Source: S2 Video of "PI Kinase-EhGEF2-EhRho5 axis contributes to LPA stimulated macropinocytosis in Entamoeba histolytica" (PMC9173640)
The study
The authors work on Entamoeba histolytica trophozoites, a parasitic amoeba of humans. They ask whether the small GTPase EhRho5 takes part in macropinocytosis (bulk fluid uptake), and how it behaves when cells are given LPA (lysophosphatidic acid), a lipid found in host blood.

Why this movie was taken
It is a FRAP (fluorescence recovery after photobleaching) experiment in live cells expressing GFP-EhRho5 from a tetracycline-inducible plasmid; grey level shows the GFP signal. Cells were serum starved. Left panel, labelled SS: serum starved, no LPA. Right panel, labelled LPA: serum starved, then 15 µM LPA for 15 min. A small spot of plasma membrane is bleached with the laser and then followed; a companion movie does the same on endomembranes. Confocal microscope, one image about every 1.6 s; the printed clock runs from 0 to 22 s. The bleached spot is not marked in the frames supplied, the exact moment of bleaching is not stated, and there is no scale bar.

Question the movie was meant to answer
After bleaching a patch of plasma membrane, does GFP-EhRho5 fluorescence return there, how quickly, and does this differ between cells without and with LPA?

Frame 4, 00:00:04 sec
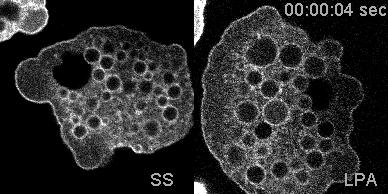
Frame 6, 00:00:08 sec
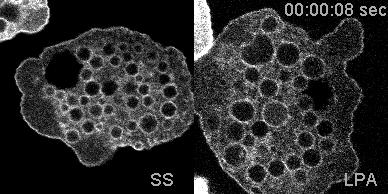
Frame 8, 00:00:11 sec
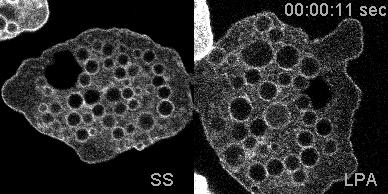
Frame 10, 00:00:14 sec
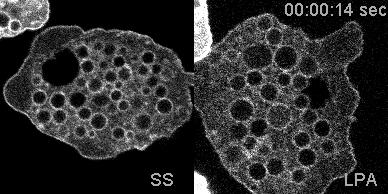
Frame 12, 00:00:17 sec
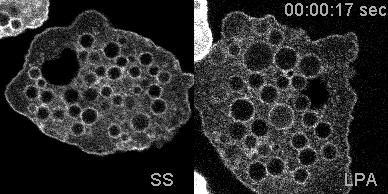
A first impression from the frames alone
An EhRho5 line stays at the former cell edge when a bleb lifts off. Seen: three blebs show a faint line across part of the base along the previous edge. The 3 s line is gone in the next image, the 14 s line is broken up by 16 s, and vacuoles stay behind the 22 s line. Established: in Dictyostelium blebs leave an actin scar (PMC5532237). Inference: part of EhRho5 may be held by cortex or by membrane attached to it, and not only by the lifted bilayer, which would be unusual for a lipid-anchored GTPase. The line could also act as a brief organelle sieve. Membrane just out of focus could look the same.

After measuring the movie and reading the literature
Short EhRho5 lines inside new amoeba blebs
In one starved amoeba, two of three new blisters (blebs) show a short glowing EhRho5 line near their base, but no line lies on the old cell edge, and it cannot be told apart from a membrane fold or the membranes of packed vacuoles.

The deciding test is missing: with no actin marker, membrane dye or z-stack, cortex and membrane cannot be told apart in this movie. A census that could be run came out against a general effect: of 37 outward events in four cells, 1 showed more ridge near the old edge than matched non-bleb edges, about what chance gives. That census also missed the lines visible by eye, so it cannot exclude short oblique ones.

The first reader named three blebs in one starved amoeba and proposed that some EhRho5 stays on the cortex when the membrane lifts. Two of the three lines are real as short ridges. At 22 s a 1.4 µm line drops from the upper neck (107 against 45 and 56), far above anything in the bleb lumen. At 3 s two strands run from the neck to the large dark compartment (ridge 14.5 and 39). At 14 s there is mainly a step plus a detached streak. The described timing is only partly right: the lower 3 s strand fades by the next frame, but the upper strand and the 14 s streak have equally strong matches there.

None of the three lies on the previous outline; medians are 0.8-1.8 µm inside, and leftward drift does not explain it for the left-facing lines. The outline sits slightly outside the membrane peak, so the nearest lines may be only about 0.5 µm from the old membrane, a distance that cortical recoil could cover.

A ridge alone is not specific. EhRho5 labels plasma membrane and vacuoles, and ridges of 26-37 existed nearby before each bleb. Random interior lines match the whole lines in 14-27% of trials, but the upper 22 s segment in only 2.6%. That segment is nearly as bright as plasma membrane while the new bleb membrane is undimmed, which a fold or other full membrane explains simply.

Repeats are absent or weak: the similar line in S3 fails the ridge test, and S7's single passing event is at chance level.

The paper shows this cell in Fig 2H unmarked; S2 Fig and S1 Table add no bleb analysis. The nearest opened paper describes F-actin bleb scars with half-life near 4 s in Dictyostelium. What would be new is a prenylated Rho marking such a scar; that is untested here. I commit to ordinary EhRho5-labelled membrane (60%), with cortex-held EhRho5 at 20%, a cytoplasmic step 15% and out-of-plane overlap 5%. I score novelty as already known because EhRho5 on plasma and internal membranes is what the paper reports; the line itself is not described in the passages read.

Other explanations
(a) EhRho5 held on the left-behind actin cortex, about 20%. For: starts at the notch as a bleb rises; the f3 lower strand fades by the next frame (39 to 14); Dictyostelium scars have half-life 4 ± 1 s; inward recoil could explain the offset, which is only about 0.5 µm for the nearest lines (inference). Against: f15 is nearly as bright as full membrane while the new bleb membrane is undimmed (102 against 109); incomplete; no general excess at bleb bases (1 of 37, a check, with its limits).
(b) Boundary between dim bleb lumen and bright endoplasm only, about 15%. For: most of f10 and the lower f15 line. Against: upper f15 and f3 stand above both flanks.
(c) Bleb overlapping unmoved membrane near the focal plane, about 5%: not separable without z.
(d) Pixel noise, ghost or scan delay: excluded for f15; unlikely for f3.
Organelle sieve: untested and not shown; in f15 a large vacuole lies within the lower bleb region.

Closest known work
Nearest, opened: PMC7007555: Dictyostelium blebs leave an F-actin scar, half-life 4 ± 1 s in control cells, with coronin on it under load. Similar: a brief line left as a bleb expands. Different: actin and coronin, not a lipid-anchored Rho; here the line is off the old outline and its identity unknown. PMC5532237 (opened): intact F-actin scar marking the old cortex. PMC9037949 (opened): scars can have gaps, so a partial line is possible. PMC5986921 (opened at keywords): Entamoeba actin dynamics, no bleb passage returned. EhRho1 in Entamoeba blebs, DOI 10.1111/cmi.12751 (abstract only, inside; not opened): EhRho1 at bleb sites, no scar stated in the abstract. Searches returned no Rho GTPase on a bleb scar. Left as new: only the possibility that EhRho5 marks such a scar, unproven.

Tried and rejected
Frame ghost: rejected. Whole-base line at 14 s: rejected, mostly a step. Line exactly on the old outline: 0 of 3. General excess of ridges at bleb bases: not found, 1 of 37, but that test missed the two visible lines, so it is weak evidence of absence. S3 SS f6 as pre-bleb control failed because the refined line caught the plasma membrane. GFP-only blebs are a poor control: bright fill and tracker overlay. Results against my reading: upper f15 matched by only 2.6% of random lines; f10 streak and upper f3 strand not weaker in the next frame; outline bias of 1-2 px makes offsets look larger.

